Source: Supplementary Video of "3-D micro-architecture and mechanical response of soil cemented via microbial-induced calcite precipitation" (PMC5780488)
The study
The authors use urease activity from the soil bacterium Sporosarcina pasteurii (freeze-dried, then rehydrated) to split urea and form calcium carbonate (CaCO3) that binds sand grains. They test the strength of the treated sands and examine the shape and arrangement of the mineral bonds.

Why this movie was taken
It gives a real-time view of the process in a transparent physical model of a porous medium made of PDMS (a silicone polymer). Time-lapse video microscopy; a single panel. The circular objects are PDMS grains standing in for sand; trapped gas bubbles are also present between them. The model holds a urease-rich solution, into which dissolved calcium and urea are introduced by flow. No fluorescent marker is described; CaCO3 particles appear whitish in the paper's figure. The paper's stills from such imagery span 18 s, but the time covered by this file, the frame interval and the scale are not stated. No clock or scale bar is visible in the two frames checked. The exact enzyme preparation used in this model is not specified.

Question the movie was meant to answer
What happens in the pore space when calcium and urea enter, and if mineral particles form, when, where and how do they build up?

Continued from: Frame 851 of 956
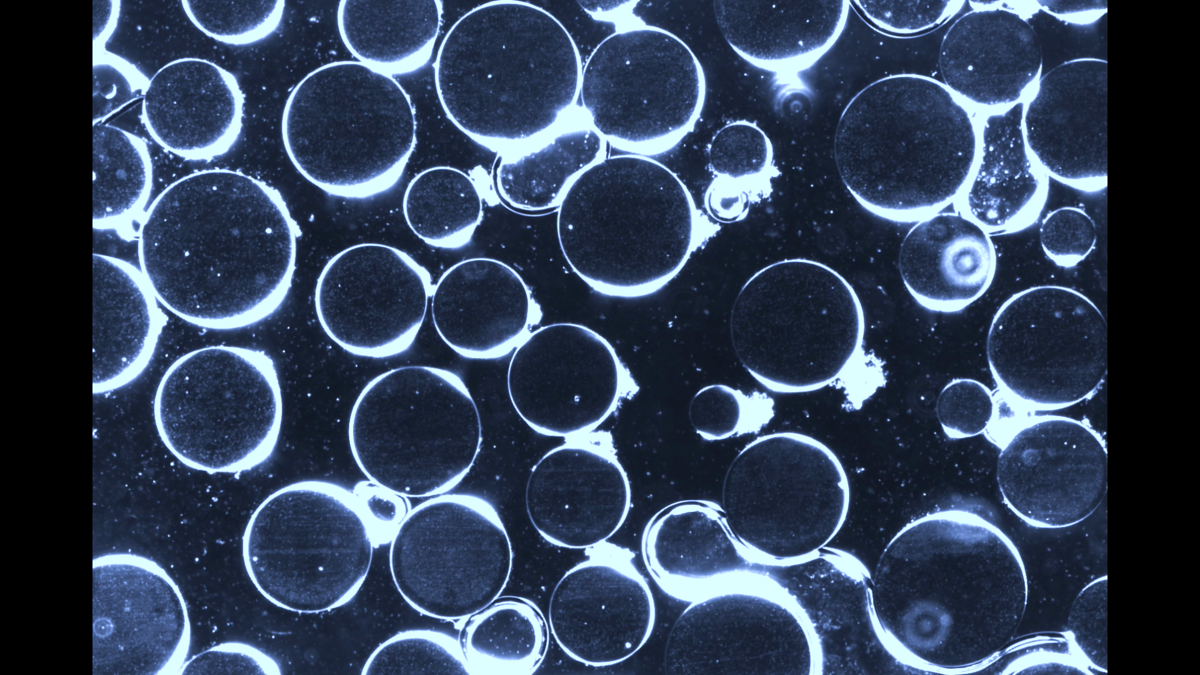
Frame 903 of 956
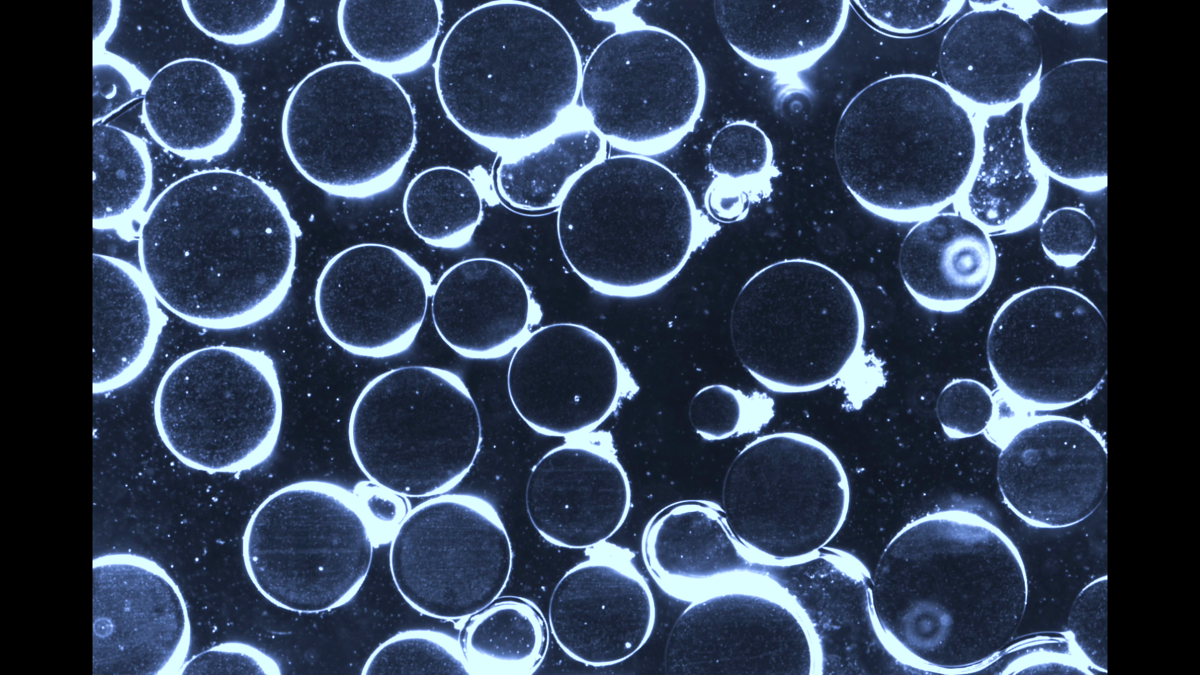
The system's progress is hidden again: the recording holds one image, with even the free specks keeping their exact places from frame 851 to frame 903. The unchanged deposits add no evidence of bonding or of a longer pause in turnover, and urease may still have been supplying carbonate unseen.

The held view does show how little of the retained material could act as cement. The ragged masses on the large central-right grain and the small central grain hang into open pore without reaching a neighbour, so even if they are firmly bound CaCO3 they would coat grains rather than join them. The bridge and the wedged mass below it do span grain gaps, where bonding could transmit load. Lee-side shelter therefore seems to decide where flocs collect, and only some sheltered sites coincide with contacts. Whether those bridging masses are bonded to the grains or merely packed between them remains untested.

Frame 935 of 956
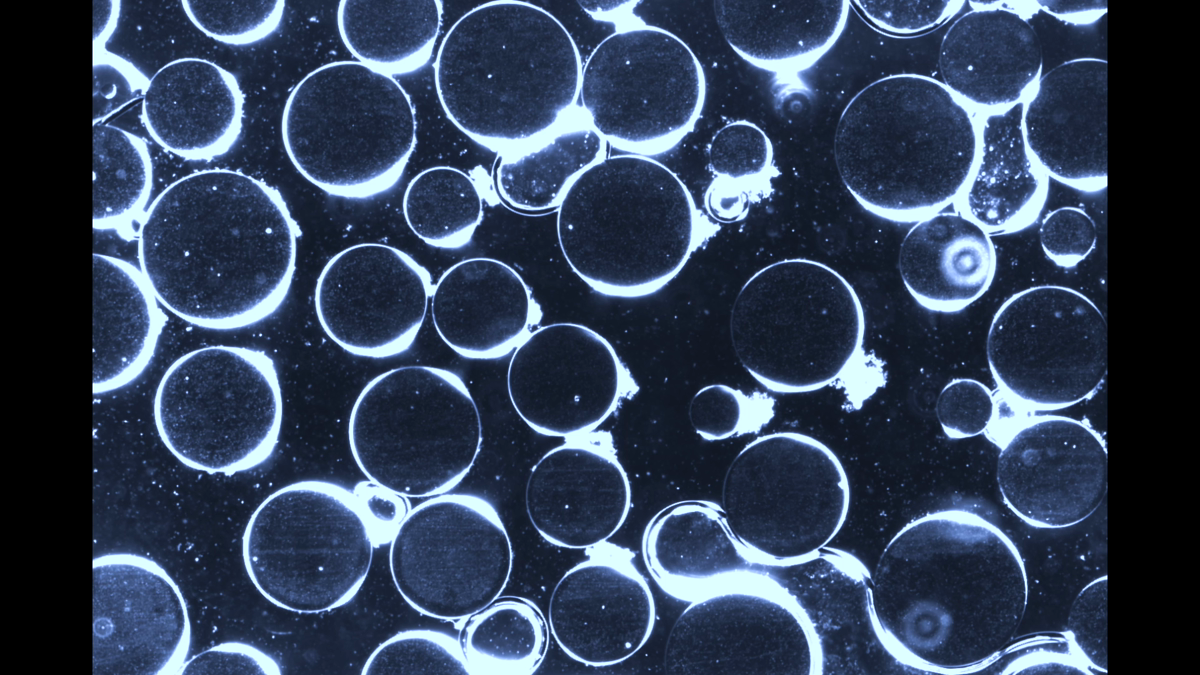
Only fine suspended particles move on, while every deposit keeps its shape through a second image change in a row, so the pause in turnover is now better supported. The free specks in the left-hand pores are rearranged. Specks seen over the grains keep their places, so those are probably stuck to or embedded in the PDMS. The bridge, the wedged mass below it, the mass beside the small bubble and the ragged central-right fringe neither shed nor gain visible material.

No bulky flocs are passing, and the deposits have stopped enlarging. That pairing supports floc capture, rather than crystal growth from solution, as the main source of visible build-up, although very slow flow would also cut the supply of fresh reagents. Urease may still be supplying carbonate for CaCO3 between particles, but any such growth is too slight to see here. The specks remain points at unchanged grain brightness, so flow is weak, and the fringes may survive because shear is low rather than because they have hardened into cement.

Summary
Urease splits urea, raising pH and supplying carbonate that can precipitate with incoming calcium as CaCO3. Here that chemistry is inferred; the frames show its probable solid product being carried, clumped and caught among PDMS grains while the flow slows down. At frame 1, smooth filaments wind through the pores and some lee-side caps already exist. Through frames 109–245, caps enlarge on central grains and scattering material increasingly appears as discrete streaks. From frames 269–455, a bridge forms between two central grains and persists, while knobs come and go and masses slide past. Bulky flocs are most conspicuous at frames 427–533 and 639–691, with ragged masses collecting behind grains and beside a small bubble. By frames 745–799, most free flocs are gone and loose outer layers have been stripped, although new material wedges into narrow gaps. At frames 851–935, mainly fine specks move and deposits remain stable. The longer particle streaks shrink from about the diameter of a large grain to mere points while stationary features keep their brightness, so slowing flow, not a shorter exposure, is the likely cause. The file contains 18 distinct images, each held for about 53 frames. No clock is visible, so rates and real times are unknown; the paper's 18 s span may mean roughly one image per second.

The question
The movie answers partly. Suspended particles are convincing by frame 245, coarse aggregates by frame 375 and ragged flocs by frame 455; because fast flow smears particles into lines, precipitation may precede frame 1. Solids collect mainly on lee sides, next to bubbles and in some narrow gaps. Abrupt arrivals, lumpy growth and repeated losses (frames 269–799) show that build-up involves capture and release of aggregates; growth in place remains possible. Inner caps and the central bridge persist to frame 935, but under weakening flow, so load-bearing cement isn't shown. Nor can the movie identify CaCO3, prove urease made it, or locate where calcium and urea first met.

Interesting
1. Deposits favour flow-sheltered sites, and early caps become the sites of later growth (frames 1, 245, 935), while many grain gaps stay open. Flow may divert mineral away from useful contacts. I'm fairly confident of the pattern; reversing flow, with and without pre-existing caps, would test the cause.

2. The edge of the lower-central gas bubble retreats by about a quarter of the neighbouring grain's diameter, mostly by frame 321, while flow is fastest; parts of the upper-central and lower-left bubble edges draw in slightly too. Gas may dissolve faster into fresh, moving liquid, urease-driven alkalinity could draw out CO2, or clogging downstream could raise pressure, which would also slow the flow. The retreat is clear, the cause speculative. Compare enzyme-free controls and different bubble gases while recording pH and pressure.

3. Filaments give way to streaks, flocs, then scattered point-like specks (frames 1, 245, 691, 935). Much of this sequence could be the same kind of suspended particles resolved better as flow slows, with aggregation adding broader flocs in the middle; late specks could even be cells. I'm fairly confident of the slowing, but not whether clogging, falling inflow or reagent depletion lies behind it. Recording inlet pressure and flow rate, adding tracer beads, and using Raman spectroscopy, DNA staining and urease-inhibited controls would separate these.

